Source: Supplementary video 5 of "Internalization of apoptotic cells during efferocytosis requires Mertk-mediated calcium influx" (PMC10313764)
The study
The authors ask what calcium inside phagocytes does during efferocytosis, the uptake of apoptotic cells. They use mouse macrophages, drugs and gene knockouts, with phosphatidylserine-coated polystyrene beads (PS beads, 6-8 µm) as stand-ins for apoptotic cells.

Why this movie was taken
It compares how macrophages handle PS beads with and without chelation of intracellular calcium. J774A.1 mouse macrophage-line cells stably express GFP-CAAX, a membrane-targeted GFP (green), which outlines the plasma membrane. PS beads are labelled with Cy3 (magenta). Left panel: control (Ctrl). Right panel: cells treated with BAPTA-AM, an intracellular calcium chelator; the methods give 5 µM with 30 min pretreatment for time-lapse imaging. Yellow asterisks mark the beads the authors followed. Live confocal imaging, one image every 20 s for 30 min; no clock is visible in the sample frames. Scale bar 10 µm.

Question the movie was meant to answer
What do the cell membrane and the beads do after they touch, how long does it take, and does this differ between control and BAPTA-AM-treated cells?

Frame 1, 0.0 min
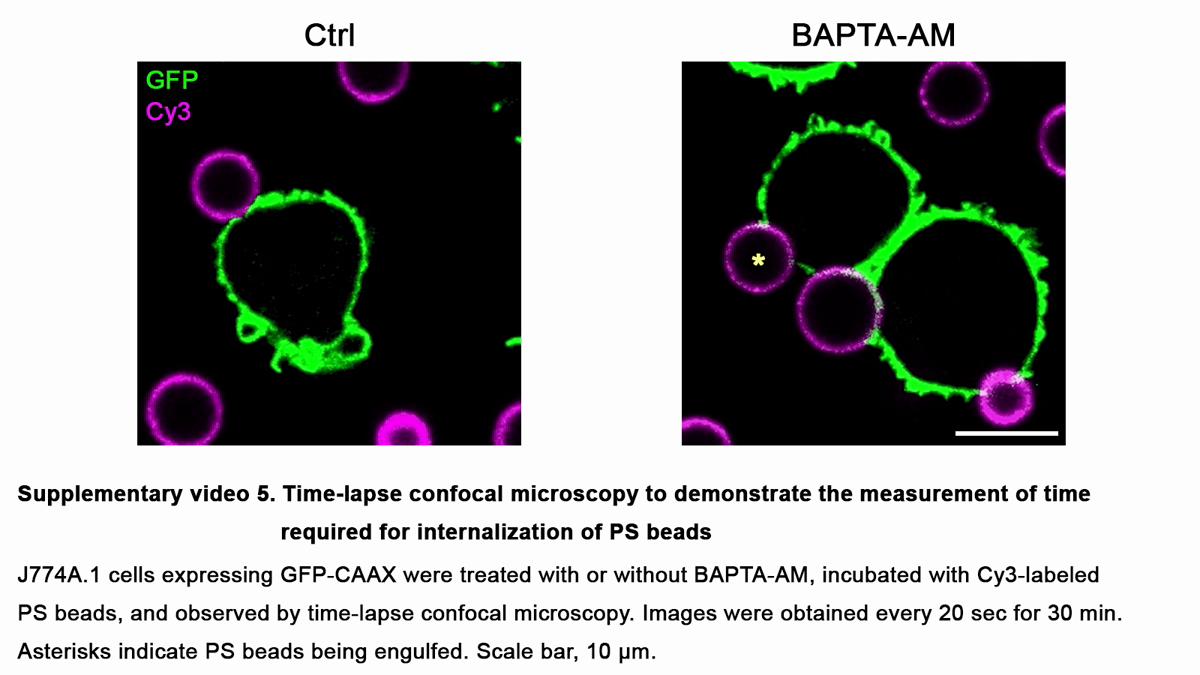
These macrophages are professional eaters, and the beads imitate dying cells by displaying phosphatidylserine, the "eat-me" lipid. In efferocytosis generally, receptors or bridging molecules bind that lipid and signal through Rac to drive actin polymerisation. Actin pushes the plasma membrane around the target as a cup, whose rim then seals to form a phagosome. GFP-CAAX is anchored in the membrane, so it can reveal a cup's advance and closure, but it reports neither actin nor calcium. BAPTA-AM enters cells and buffers calcium rises, testing whether binding, cup extension or sealing depends on them.

At the start, the control macrophage touches one bead along its shoulder without yet wrapping it; its membrane is most active at the opposite pole, where ruffles fold into loops that may be forming macropinosomes. The two BAPTA-AM-treated cells, pressed together, still bear short surface projections and contact several beads, so chelation has not abolished contact. The followed bead touches the upper cell with most of its surface free, while GFP membrane lines part of a second bead lodged against the larger cell, perhaps a shallow cup. No bead at these contacts is fully enclosed in this optical section, though membrane above or below it is invisible. How long these contacts have existed is unknown.

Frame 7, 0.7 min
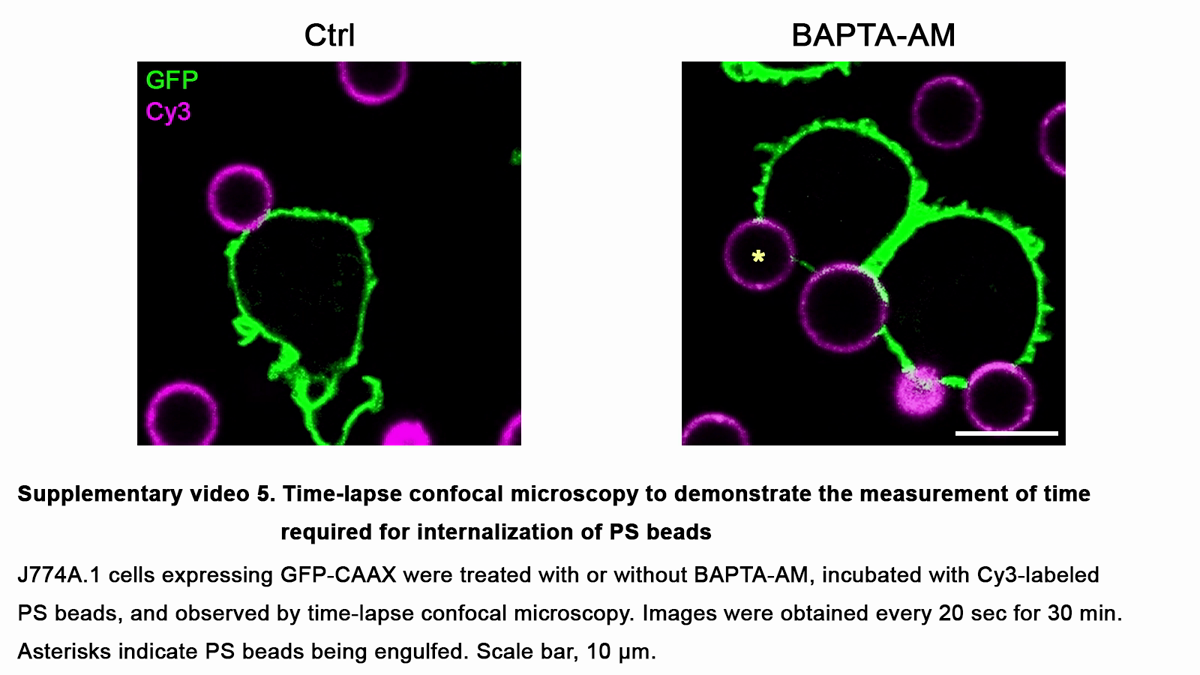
The control macrophage is throwing out membrane on the side away from its bead. Within 40 s the folded ruffles open into long, thin processes, probably actin-driven sheets cut edge-on by the optical section. That weakens my macropinosome suggestion: most of those loops unfolded, and no vesicle is seen entering the cell, although a new loop sits at the protrusion base. The cell body shifts toward this active pole and the bead moves about 2 µm with it while neighbouring beads hardly move, so the bead is tethered. GFP-CAAX now overlaps the bead coat at the contact, but no cup arms climb its sides. Binding seems to have come before engulfment here.

The BAPTA-AM-treated cells keep their short projections but make no comparable extensions, and the followed bead is no more enclosed: the upper cell's thin lower margin runs from it to the larger bead beside it, so the bead interrupts the cell outline. Another bead has come into the section beneath the larger cell, probably by moving vertically rather than being engulfed. One cell's ruffling burst cannot yet be credited to calcium.

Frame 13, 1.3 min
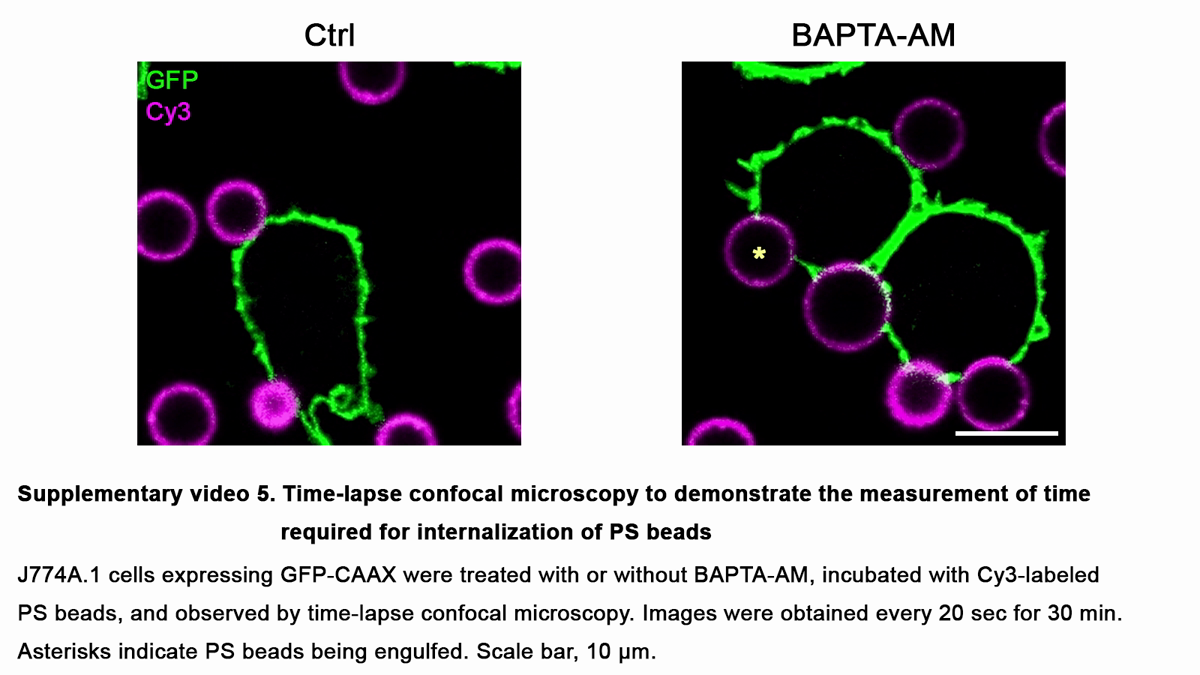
The control macrophage now contacts a second bead, at its ruffling pole. This bead appears beside the cell within 20 s and is cut near its cap, so it probably settled from above or below rather than being pulled in sideways. By 1.3 min GFP membrane overlaps its cell-facing side and a thin process runs past it. That could be an early cup or simply a ruffle lying alongside. The long processes have collapsed into a tangle and then a curled sheet with a small loop, so macropinosome formation is possible again, though no vesicle is seen entering. At the shoulder, the first bead travels about 1.3 µm further with the cell, but its contact still spans only about 2.5 µm, so adhesion holds without clearly spreading, and no arms enclose it.

The BAPTA-AM-treated upper cell now extends forked projections a few micrometres long beside the followed bead, so chelation has not abolished protrusion. It also gains contact with a drifting bead on its far side. The followed bead remains bound but not enclosed, so delivery and binding continue while neither condition shows completed uptake.

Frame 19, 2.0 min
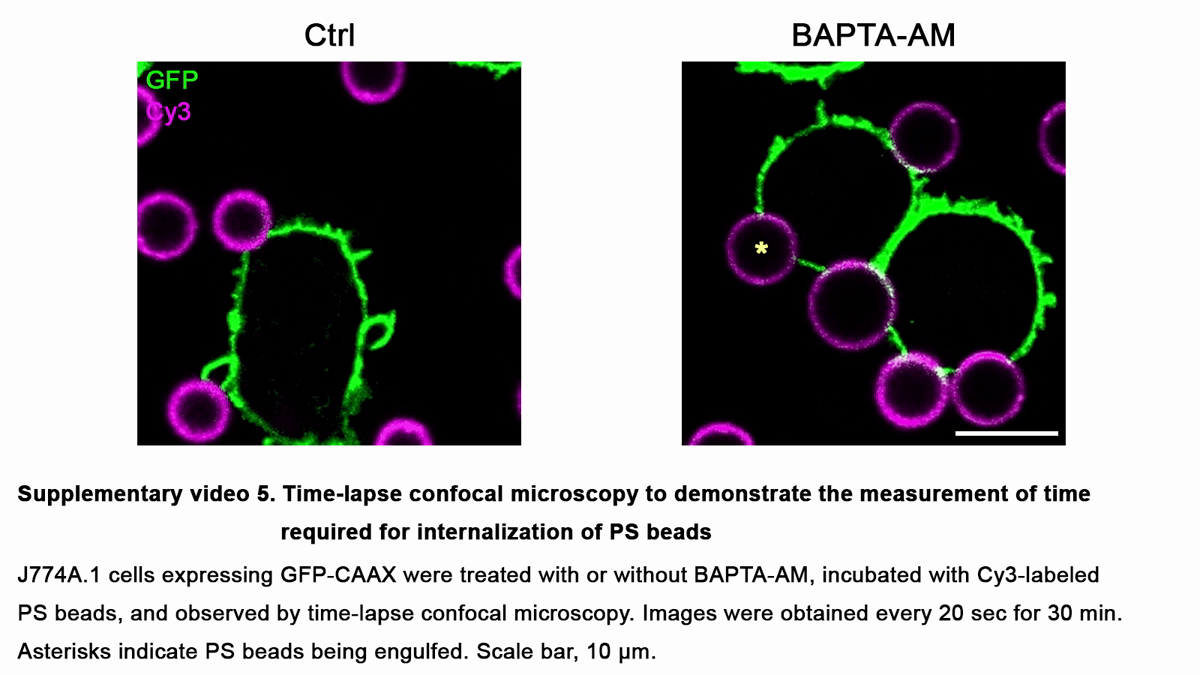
The control macrophage appears to fish for a bead. A thin membrane loop from its flank reaches a bead lying a few micrometres away by 1.7 min, with GFP-CAAX overlapping the bead coat. By 2.0 min the loop has shortened and the bead lies about 2 µm nearer the cell. Retraction after phosphatidylserine binding probably pulled it in, perhaps through actin and myosin, though spreading of the cell body also narrows the gap. The bead cut near its cap has left the section without visible enclosure, which weakens my early-cup reading. The shoulder bead still moves with the cell, unwrapped. A new loop curls back on the opposite flank, possibly a macropinocytic ruffle.

The BAPTA-AM-treated upper cell has withdrawn its forked projections and raised another elsewhere, so its surface remains dynamic. The followed bead still interrupts the cell outline, but no arms surround it.

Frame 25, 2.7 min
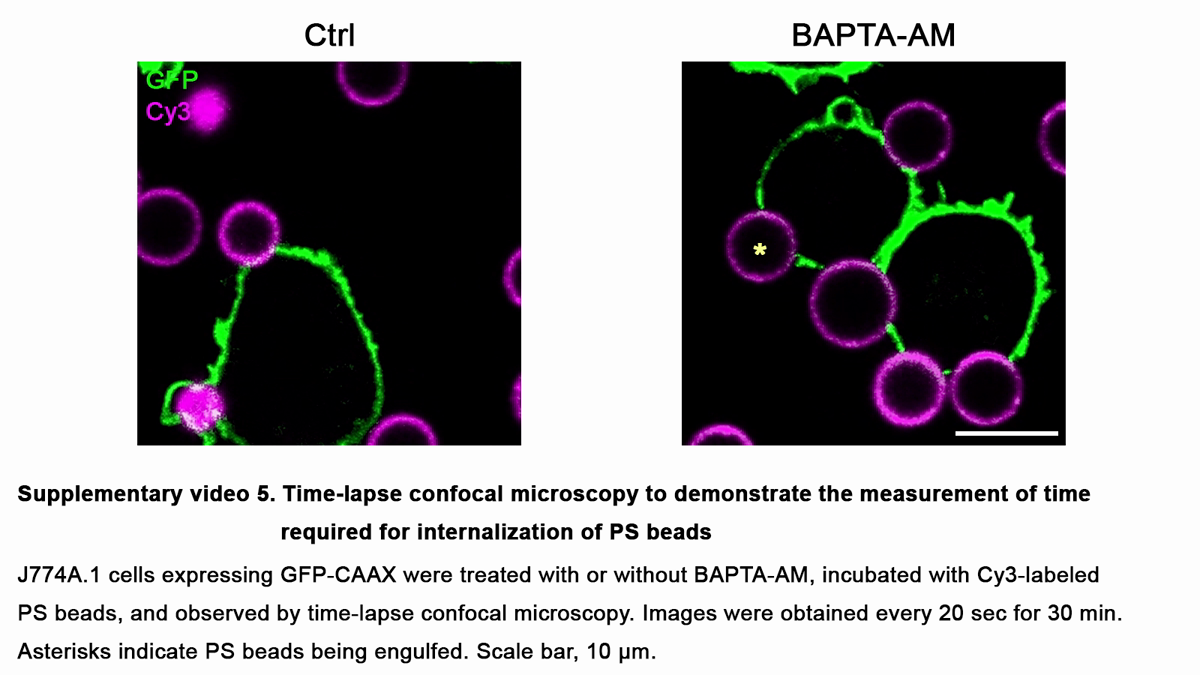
The control macrophage is now wrapping the bead it drew to its flank, the clearest cup-like behaviour so far. By 2.4 min GFP-CAAX overlaps the bead's outer side, facing away from the cell body, while the earlier loop has opened into a forked process. By 2.7 min membrane arches around the bead with GFP on several sides. Actin-driven sheets probably spread along the phosphatidylserine, but closure is not shown: the bead is now cut near its cap, so it has shifted vertically, perhaps hauled over or under the cell. The opposite flank's loop became a sheet and then smoothed away with no vesicle seen, weakening the macropinocytosis reading. The shoulder bead is still dragged along unwrapped, so binding alone does not set when a cup forms.

The BAPTA-AM-treated upper cell raises a small closed loop at its crown, so folding of membrane survives chelation. Its followed bead stays bound and unenclosed.

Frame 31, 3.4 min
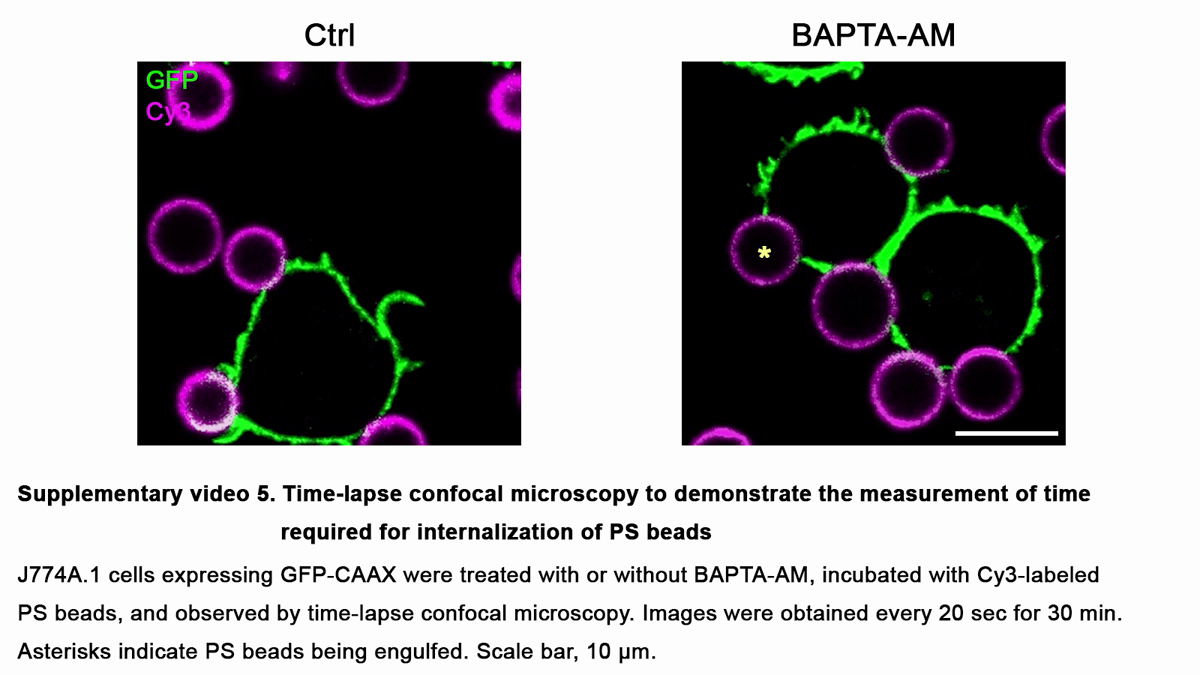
The control macrophage holds its captured flank bead in a partial cup. By 3.0 min the outer membrane arch has gone, and when the bead's wider section returns at 3.4 min, GFP-CAAX overlaps roughly its cell-facing half, with short lips at both edges and its outer side bare. I therefore correct my "wrapping" reading: the arch was a transient fold, not a closing cup. Membrane probably now advances along the phosphatidylserine, though the bead's vertical shift prevents measuring its progress.

The cell body also becomes more compact, its lower margin now visible and its shoulder about 1-2 µm lower, with the shoulder bead following. Cortical contraction is possible, as is a shift in position. Between 3.0 and 3.4 min its far flank throws out a hooked process several micrometres long, away from any bead, so protrusion isn't confined to targets.

In the BAPTA-AM-treated upper cell, the crown loop collapses into short projections, some rising near the followed bead, which remains bound without a cup.

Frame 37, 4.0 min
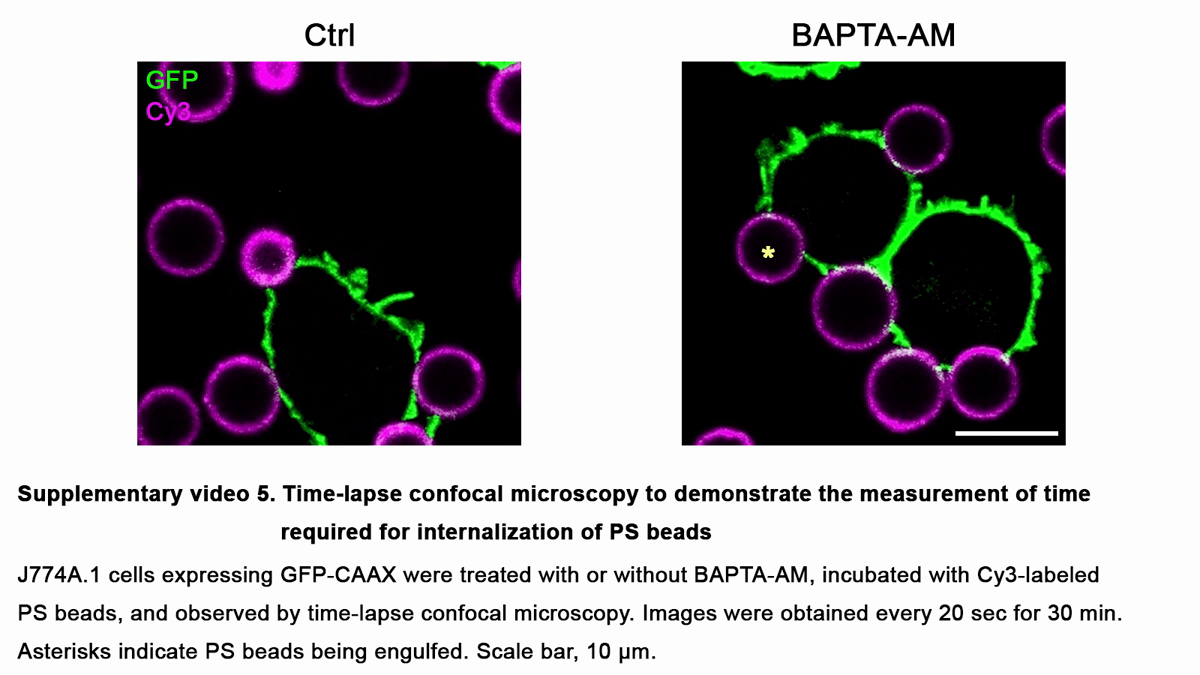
The control macrophage probably captures another bead. At 3.7 min a bead lies about 2 µm beyond its far flank, where a short process points toward it. By 4.0 min the bead touches the membrane, GFP-CAAX overlaps the contact, and a sheet lies between it and the bead below. The bead moved about 3 µm while the cell edge barely shifted, so retraction of a bound process is plausible, though drift could do the same.

The opposite flank's cup is no longer visible by 3.7 min: only a narrow patch of GFP-CAAX remains where a bead meets the cell. The cup may have come apart, or its bead may have left the section and been replaced by a newcomer, so my partial cup cannot be counted as progress toward uptake. The shoulder bead moves about 1 µm with the cell, sitting in a gap in its outline without enclosing arms.

The BAPTA-AM-treated upper cell raises a forked tuft above the followed bead, which stays unwrapped.

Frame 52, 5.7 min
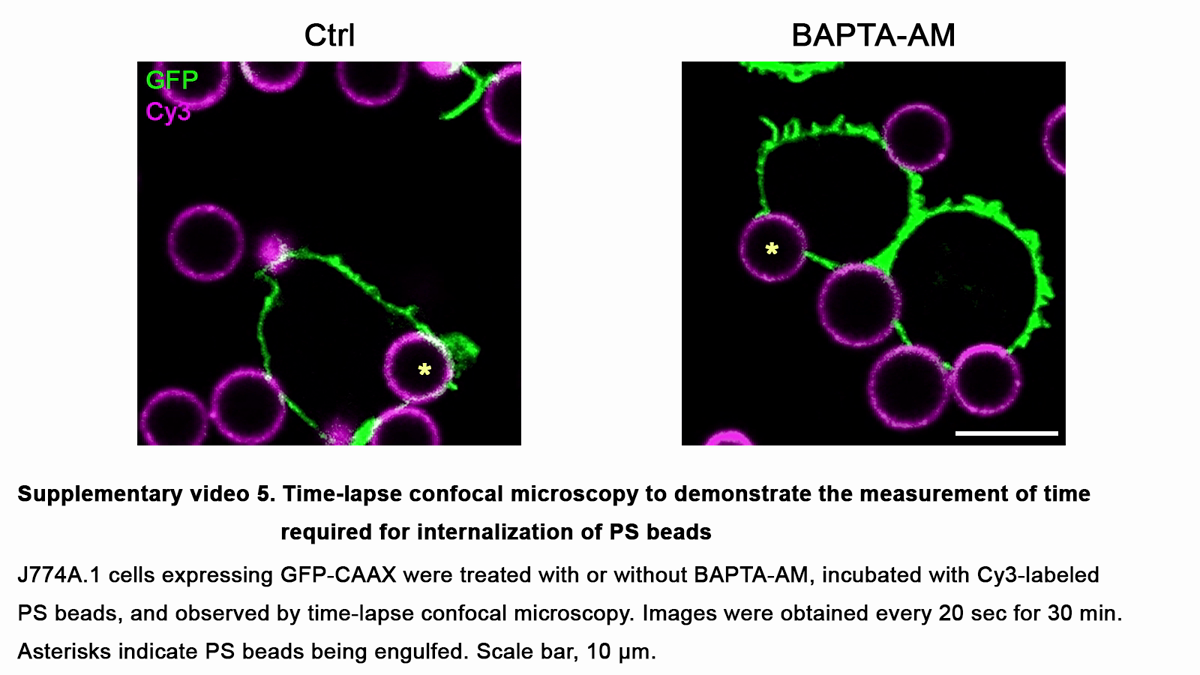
The control macrophage is now engulfing the bead it caught on its far flank, the first convincing phagocytic cup here. At 4.6 min membrane touches only the bead's inner side. By 4.9 min GFP-CAAX traces much of its circumference, and from 5.2 to 5.4 min the bead jumps inward as ruffled membrane appears beyond its outer face. By 5.7 min it sits about 3 µm deeper, with membrane capping its upper and outer sides. Actin-driven lips probably advanced along the phosphatidylserine, with contraction perhaps drawing the bead in. Sealing is unproven: the cover is uneven near the neighbouring bead below, and GFP is faint on the cytoplasm-facing side. The nearby forked process shortens and merges into the flank, possibly lending membrane. The shoulder bead shrinks to a small cap as it shifts vertically, so its uptake cannot be judged.

The BAPTA-AM-treated upper cell keeps remodelling short projections, including a brief loop beside its followed bead, yet the bead stays bound at the surface. Chelation thus spares ruffling here while uptake lags, though these are single cells.

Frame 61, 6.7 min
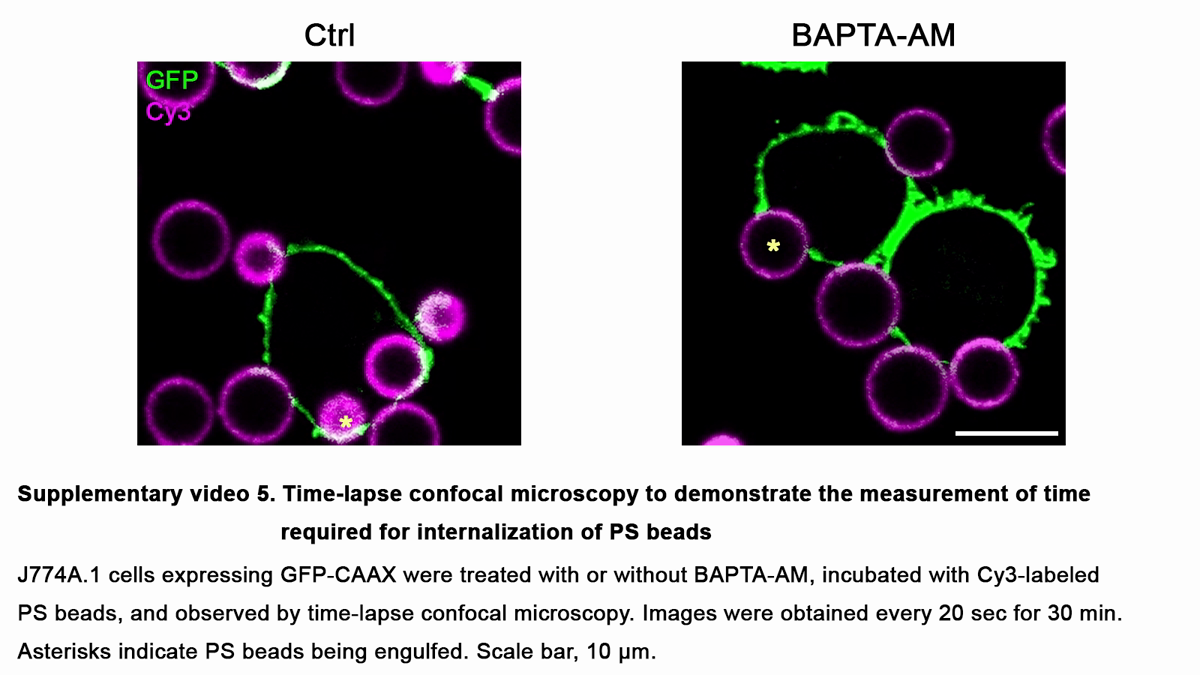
The control macrophage appears to complete its first uptake. By 6.1 min a near-continuous line of GFP-CAAX passes outside the far-flank bead, about two minutes after it touched the cell, and the authors' asterisk has already left it, consistent with scoring it as internalised; by 6.7 min the bead sits deeper. The cup rim has probably sealed, though fusion out of plane is unseen. The bead's cytoplasmic side shows almost no GFP, so phagosome membrane may be too faint to detect or may have lost the probe, as some charge-dependent membrane probes do in other macrophages.

The ruffle beside this bead becomes associated with another bead, which settles onto the same flank: at 6.4 min GFP overlaps nearly all of that bead's cap, and by 6.7 min only its cell-facing side. A bead at the lower margin gains an asterisk at about 6.5 min and reappears inside the outline, with membrane beneath its outer side, suggesting a second engulfment. The shoulder bead remains bound and uncovered, so uptake differs between beads on one cell.

The BAPTA-AM-treated upper cell still ruffles, but its followed bead remains unenclosed.

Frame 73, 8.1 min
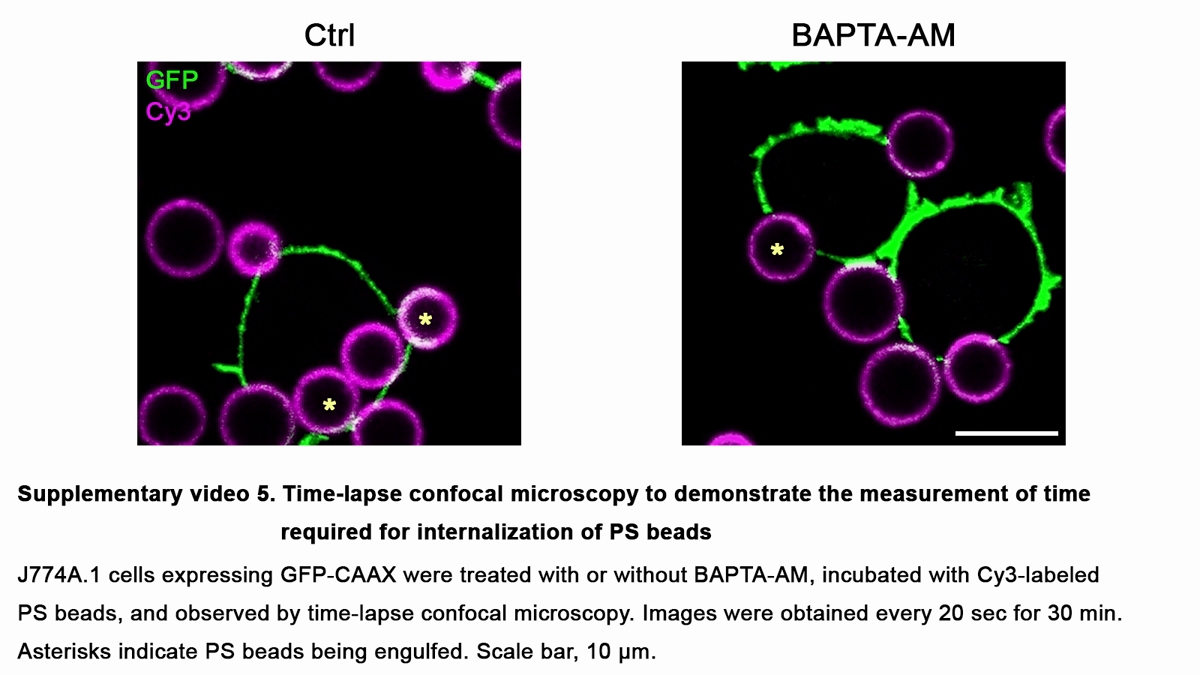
The control macrophage is taking in its second bead while starting a cup on a third. The lower-margin bead moves about 2 µm inward. GFP-CAAX traces its outer side at 7.2-7.6 min, then fades from most of its coat by 8.1 min. Sealing may be close, but membrane near its lower edge makes full closure uncertain. The first internalised bead also moves about 2 µm deeper, with a thin membrane still outside it, supporting uptake.

The far-flank bead's GFP overlap nearly vanishes between 7.2 and 7.6 min, so the earlier patch was transient or left the section. A cup then forms quickly: GFP covers the cell-facing side at 7.9 min and much of the circumference by 8.1 min, probably as actin-driven lips spread along phosphatidylserine. The shoulder bead stays attached without a cup.

In the BAPTA-AM panel, the larger cell raises a spike that broadens into a sheet and the upper cell's crown ruffle thickens, yet the followed bead remains unwrapped. Protrusion persists without being organised around that bead.

